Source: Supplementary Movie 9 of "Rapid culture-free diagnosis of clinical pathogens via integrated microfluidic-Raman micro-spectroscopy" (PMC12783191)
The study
The authors build a microfluidic device meant to pull microbes out of patient samples. Salt is first removed by dialysis, then the sample flows over electrodes on a chip, where an alternating (AC) voltage exerts a dielectrophoretic force on cells.

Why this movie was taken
It is one of a set testing different bacterial and yeast species on the chip. Here the cells are Candida albicans, a yeast isolated in the clinic, at about 5,000 CFU/ml in deionised water, stained with the red fluorescent dye BactoView Live Red and imaged by fluorescence (shown in grey). Flow is 200 µl/min (Methods; the movie legend prints mL/min). The field shows the interdigitated electrode array, seen as parallel vertical stripes; electrodes are 20 µm wide, but the paper does not say whether they are the lighter or darker stripes. AC voltage (40 V; 100 kHz in the system's setup) is on from 5 s to 125 s. A clock is printed, 1 to 130 s, about 1 s per frame. One panel; no scale bar; flow direction is not stated.

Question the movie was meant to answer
How do the yeast cells behave over the electrodes before, during and after the voltage is applied?

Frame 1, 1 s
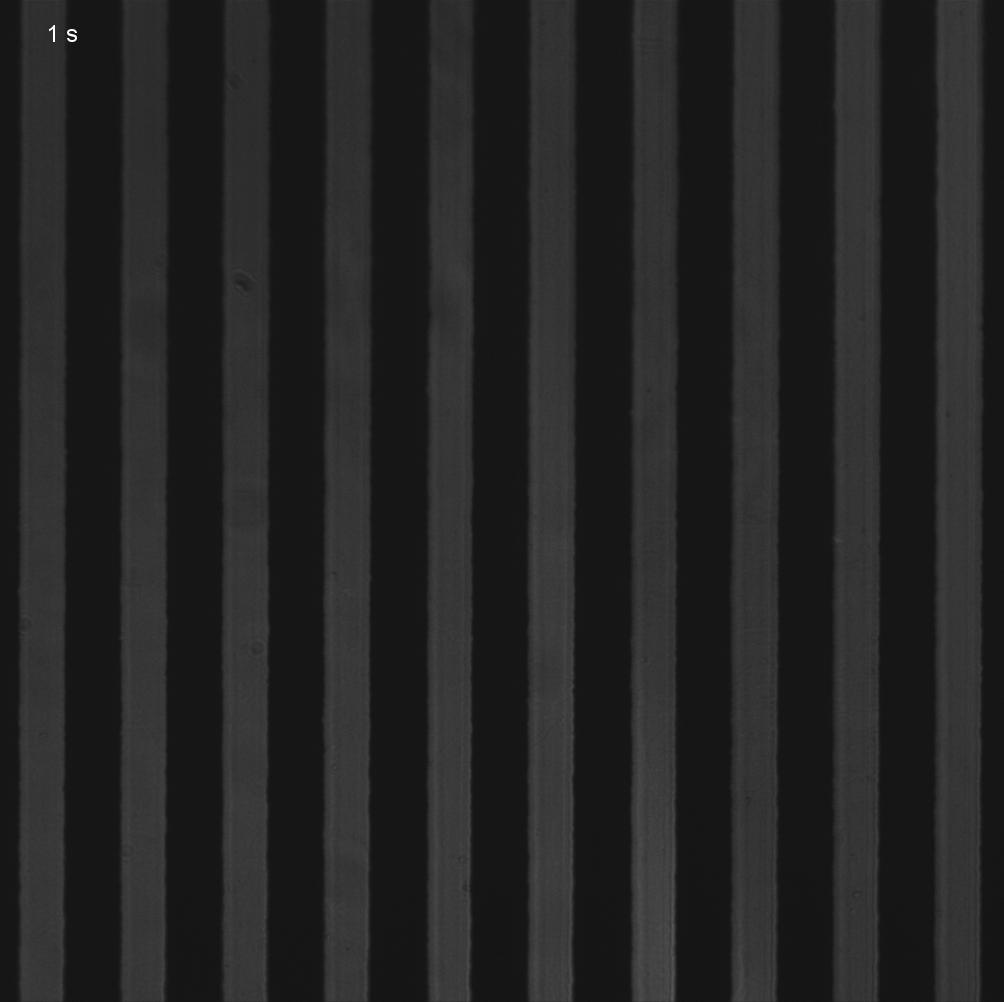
The cells under test are *Candida albicans* yeasts, typically ovals about 4-6 µm across. They have no flagella, so here they go where the water carries them unless another force acts. Each has a conductive cytoplasm inside a thin insulating plasma membrane, surrounded by a glucan, mannan and chitin wall. The dye, a DNA-binding stain, should make each cell shine as a bright body.

In an AC field, charge builds up across these layers and the cell becomes a dipole. In other work, intact yeasts in low-salt water at around 100 kHz polarise more strongly than the medium and are drawn to the strongest field, usually at electrode edges (positive dielectrophoresis). Dialysis matters because salty water would weaken or reverse this pull. The experiment asks whether it can beat the drag of flow, and whether release follows when it stops.

At 1 s the voltage is off, and no bright yeast is seen held on any stripe or edge, so there is no evident sticking without a field. The few faint marks are too dim to count as stained cells. At 5,000 CFU/ml and 200 µl/min, only about 17 colony-forming units enter the whole chip each second, so an empty field is expected; fast-moving cells could also blur out.

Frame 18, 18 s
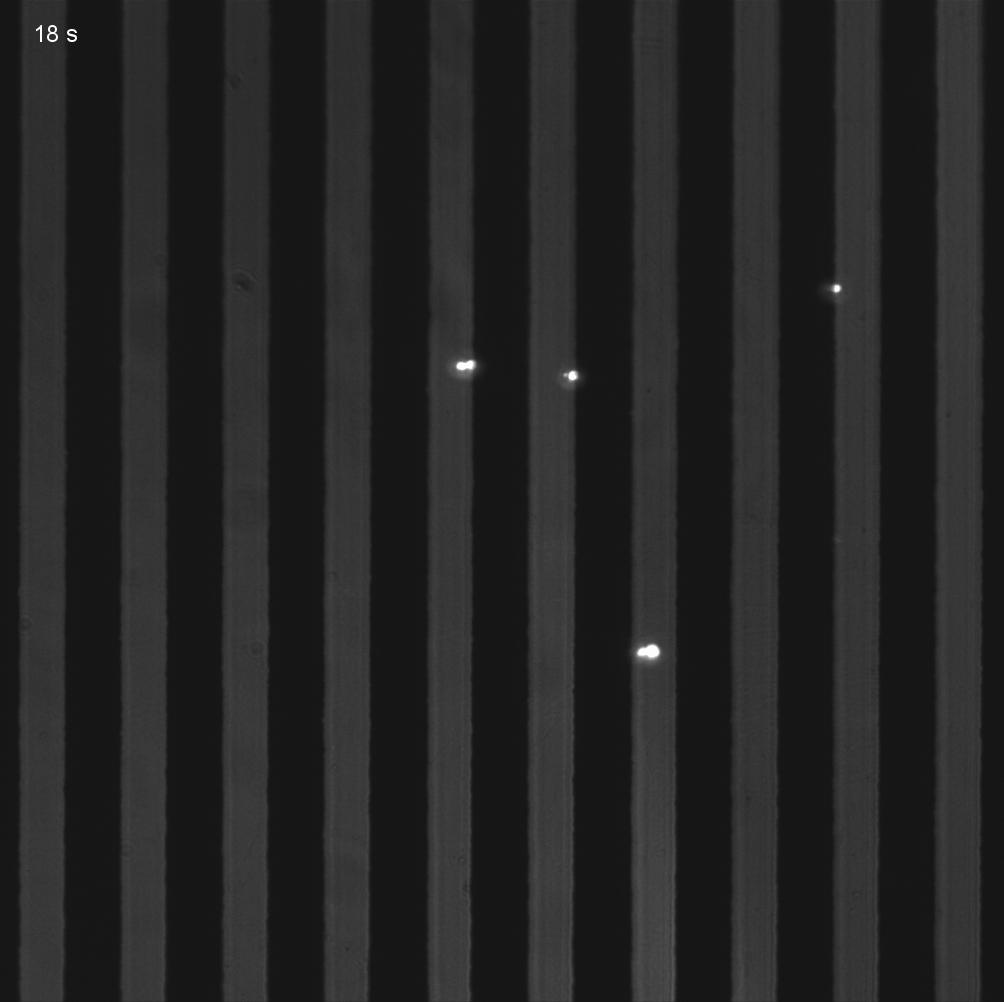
The field is now catching yeasts against the flow. The electrodes were energised at 5 s; a stained body appears at 10 s and is still in the same place at 18 s, so the trapping force on it outweighs drag. Three more appear at 16 and 17 s and stay put to 18 s, so they are held too. Three of the four sit on or just inside stripe edges, on both left and right sides, as expected for positive dielectrophoresis, where the field is steepest. The fourth, the brightest, lies farther in, its larger lobe near the middle of a lighter stripe. Polarisation takes far less than a second, so the wait probably reflects how rarely cells arrive.

Two of the bodies are clearly two-lobed. The first was already double when first seen, and the lower one has unequal lobes, which suggests mother cells with attached buds, common in this species (PMC7143313), although two cells joined by their dipoles are possible. Both point across the stripes, probably aligned with the field, but flow in that direction could contribute.

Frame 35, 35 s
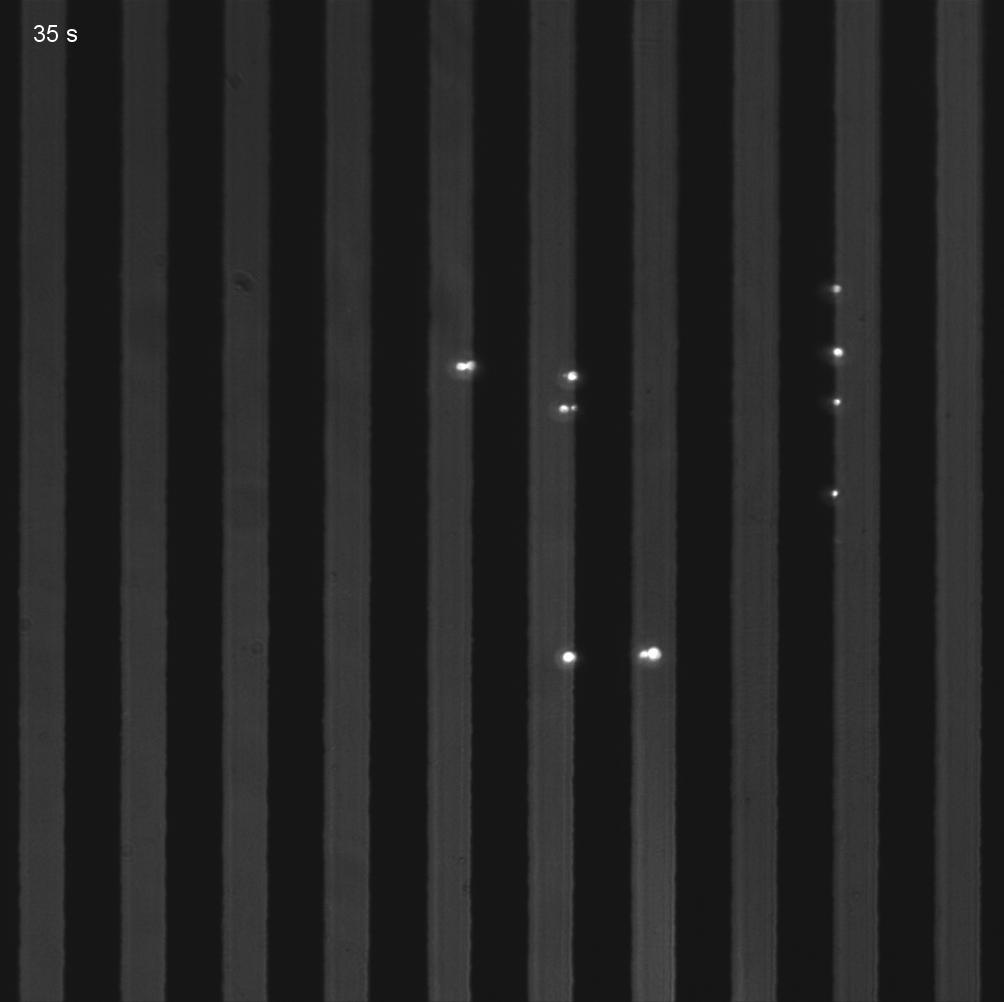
The field goes on collecting yeasts without losing any: all four earlier bodies are still in place, and five more bring the count to nine. Two of the new ones appear at 21 s, none over the next 8 s, then one each at 30, 31 and 34 s. This patchy pace fits chance arrival of sparse cells. Budding cannot explain it, since *Candida* takes an hour or more to divide.

The newcomers again settle at or a few micrometres inside stripe edges, three of them along an edge already holding one. Two of these are small and dim from the moment they arrive, perhaps small cells or poorly stained ones. Dielectrophoretic force scales with cell volume but drag only with radius, so if they are truly smaller, holding them suggests spare trapping strength.

One newcomer has a small, dim second lobe, again pointing across the stripe. It is probably a bud, though a small particle held beside the cell is possible.

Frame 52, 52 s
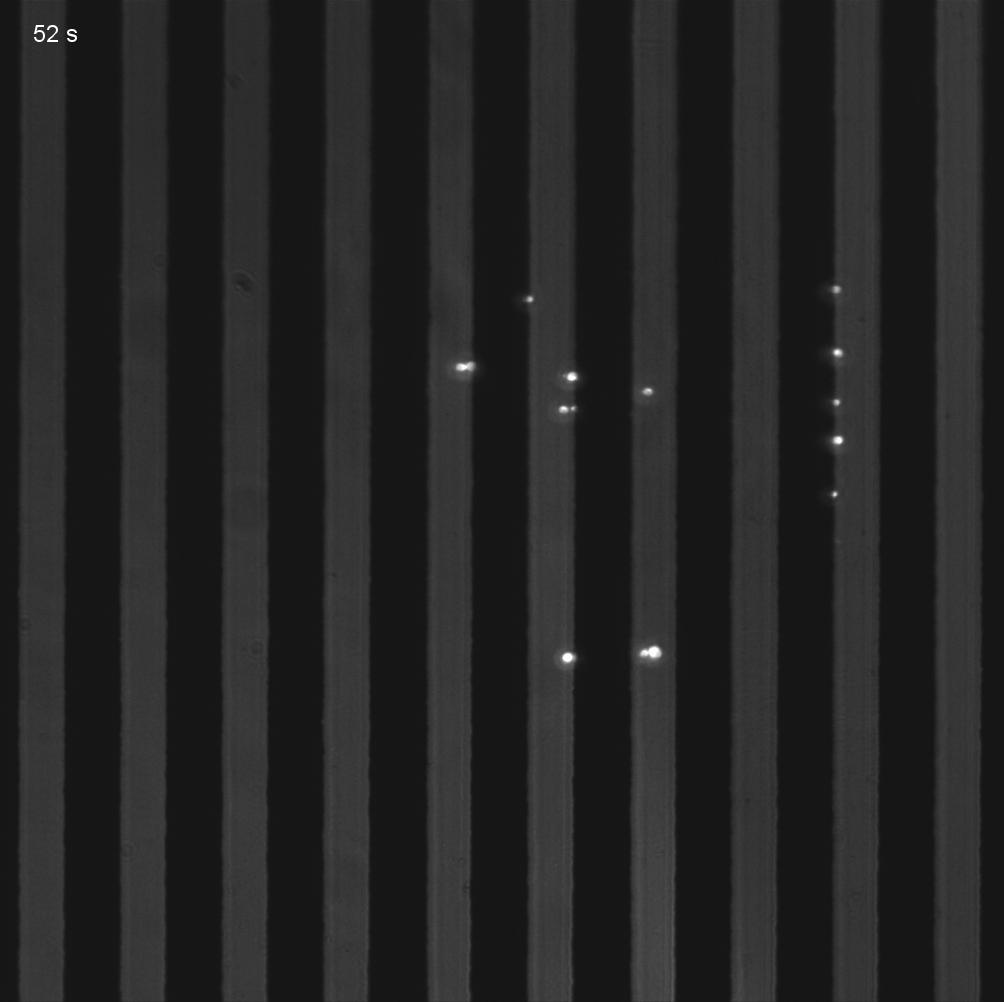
The field keeps adding yeasts and loses none: all nine held bodies stay in place and three more settle, at 42, 49 and 51 s, making twelve. The last sits in the same place at 51 and 52 s. Three arrivals against five over the previous equal interval is within chance for so few cells.

One newcomer lands between two cells on the edge that now holds five, without displacing either. That edge is therefore not saturated. Dipoles side by side across the field should repel, but at several cell widths apart that push is probably weak.

The first cell has now been held for 42 s, and it and the other early captures have faded to about half or two-thirds of their arrival brightness while the stripes have not. Bleaching of the dye is likeliest, though loss of stain is possible, so dimness in a long-held cell no longer means a small one. In other work, yeasts with leaky membranes lose ions in low-salt water and polarise less, so lasting capture fits intact cells. The stain does not test viability, and adhesion could also hold cells; switching off will help separate the two.

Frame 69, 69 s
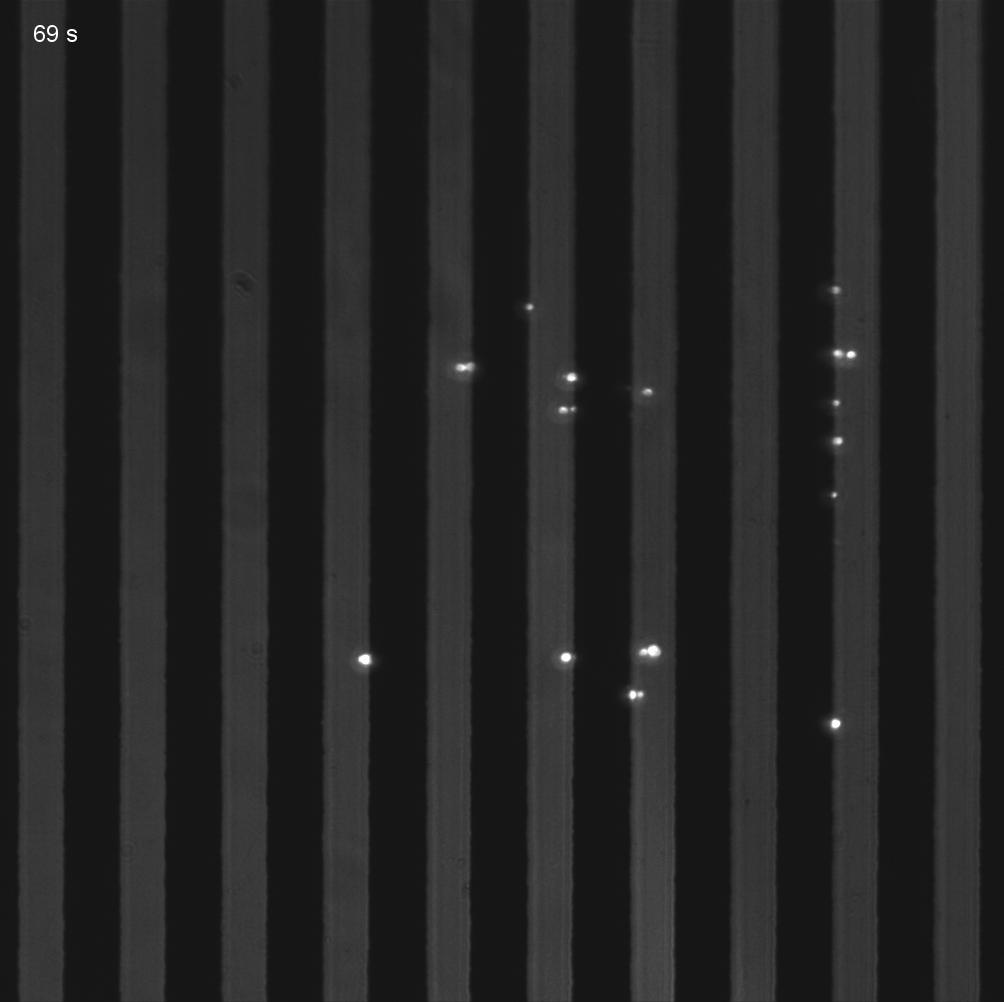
The field keeps adding yeasts, and some now meet each other. Four more settle, making sixteen: a two-lobed body at 55 s, then single bodies at 56, 63 and 66 s. All twelve earlier bodies remain. By 66 s a very faint speck, too dim to count as a stained yeast, also lies at the stripe edge beside one held cell.

The 66 s newcomer stops beside a yeast already held at the edge, the two lying in line across the stripe. Dipoles in line with the field attract end to end, and in other cells under dielectrophoresis this builds chains along the field (PMC4094478), so this is probably the start of a "pearl chain". It shows that two cells can pair within about a second here, making buds a less certain explanation for the earlier doubles. The 55 s body was already double when first seen, so it could be either.

Between 67 and 68 s, one small yeast, dim since its arrival, shifts about 3 µm along its edge without leaving. Dielectrophoresis pulls strongly toward an edge but weakly along it, so a weakly held cell could slide; its unchanged brightness makes unseen replacement unlikely. Sliding argues against firm adhesion for that cell.

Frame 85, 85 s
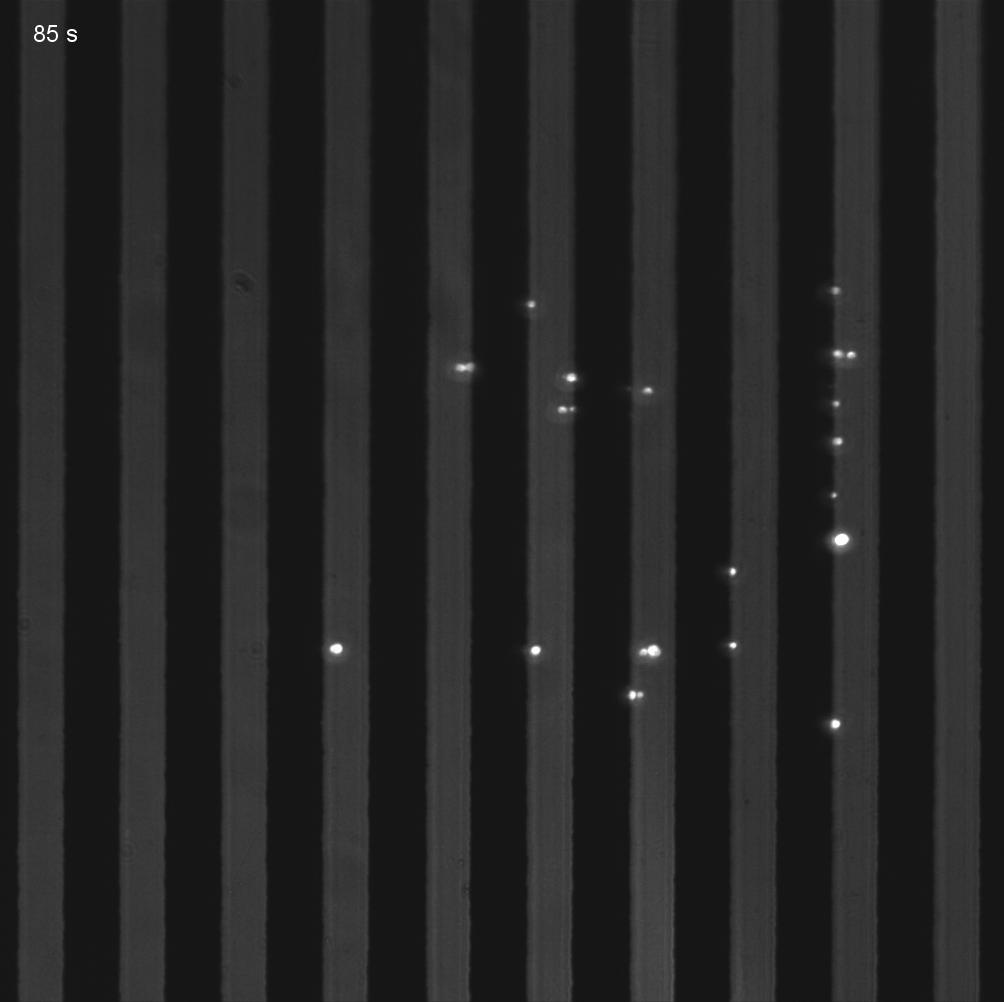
The field still gains yeasts and loses none, but two cells show that trapping leaves room to move. All sixteen earlier bodies remain and three join them: two single cells at 77 s, then a large, bright body at 85 s. This last could be a big cell, a budding pair or a clump, and has been seen only once.

Two bright yeasts cross most of a stripe's width, about 12 µm, and settle close to its opposite edge, one between 79 and 80 s, the other between 82 and 83 s. Each crossing takes a second or less. The first had sat still until then. The second had crept about a micrometre inward over the preceding 50 s and slipped another 1-2 µm at 79 s, just before the first one hopped, so both were perhaps unsettled by the same small disturbance; neither was firmly stuck. Both edges offer strong field, with a weaker region between; drag probably pushed them over this barrier before the next edge recaptured them. That both go the same way, landing on the edge side where all three newcomers settle, hints that flow runs in this direction, though a local disturbance or shift in polarisation is possible.

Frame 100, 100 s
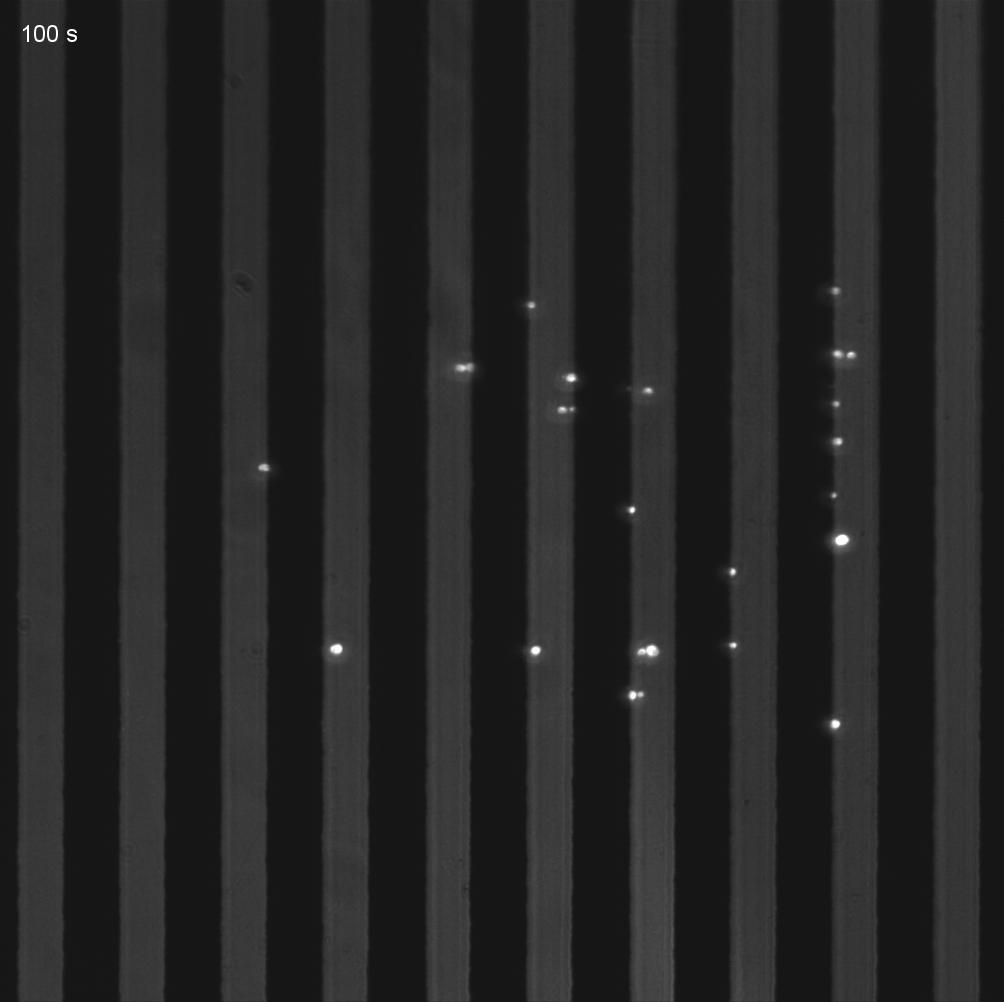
The field keeps its hold on every yeast, and two more settle, making twenty-one. None arrives over the first 8 s, then both appear between 93 and 95 s, on different stripes, and stay put to 100 s. Two against three in the previous interval fits chance arrival. The large body first seen at 85 s is still in place, so it was truly captured, and the two yeasts that hopped remain at their new edges, confirming recapture.

The newcomers settle on opposite edge sides, which weakens my earlier use of landing side as a hint of flow direction. One lies on a previously empty stripe, farther along the direction of the hops than any other held cell. If flow does run that way, this cell passed several stripes before capture, probably because it travelled high above the chip, where the field is weak, and sank or was drawn down gradually. A more direct arrival from elsewhere is possible.

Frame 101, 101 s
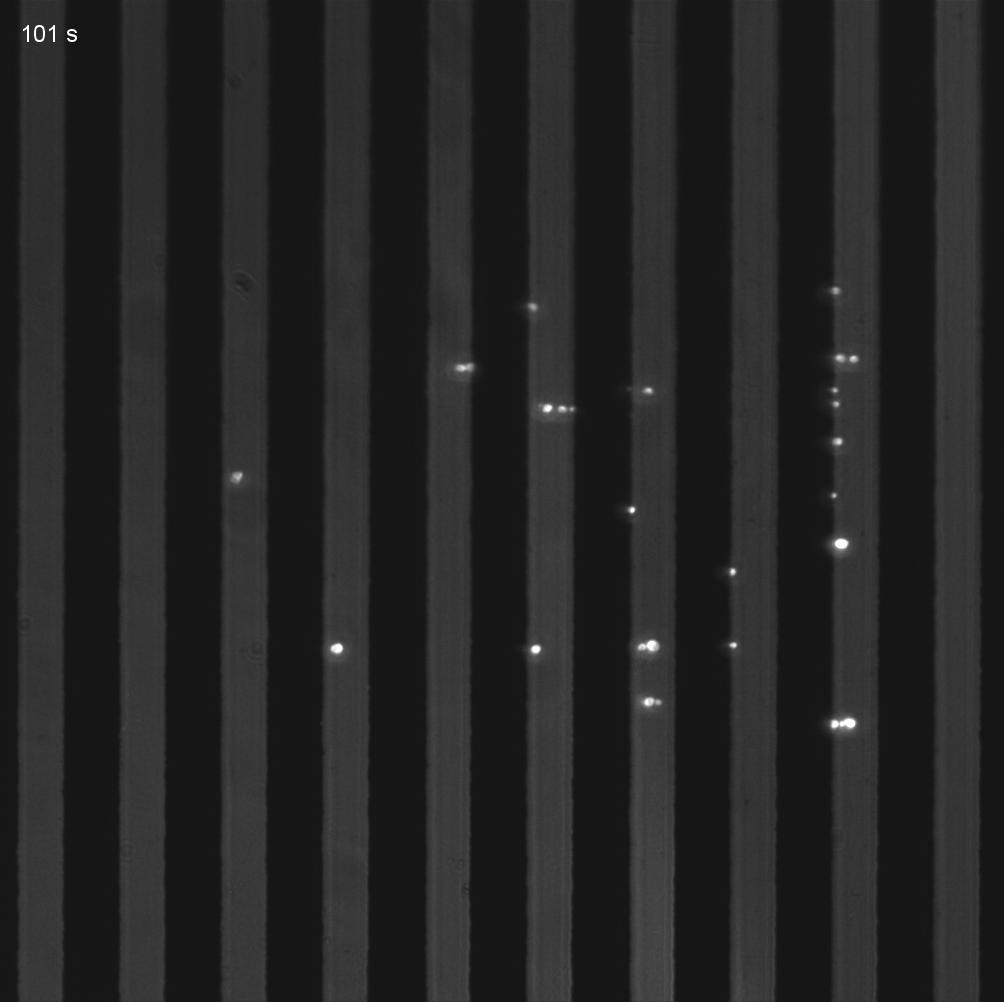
About a third of the trapped yeasts suddenly shift within about one second, though the voltage should still be on, while the rest do not move. None is clearly lost: the bright cell missing from its edge has moved about 15 µm to lie in line with a two-lobed body, whose own lobes stayed put, and the row's brightness matches the two together. This strengthens the case for dipole-driven pearl chains. A bright newcomer, with a smaller, dim body between it and the held cell, lines up in the lowest row on the crowded edge, and a small, dim yeast appears higher on that edge.

A single yeast and a two-lobed body leave opposite edges and move inward, the single one about 11 µm and the double about 7 µm. The lobes of the double travel together, as a mother and bud would, but the pair formed at 66 s also shifts as a unit, so dipole attraction alone can couple cells. Three other bodies slip a few micrometres or less along the stripes. Because several cells shift at once but in different directions, and their neighbours stay still, a simple flow surge is unlikely; a brief field change or local fluid swirling is possible. The opposed moves further weaken my earlier inference of flow direction from the hops.

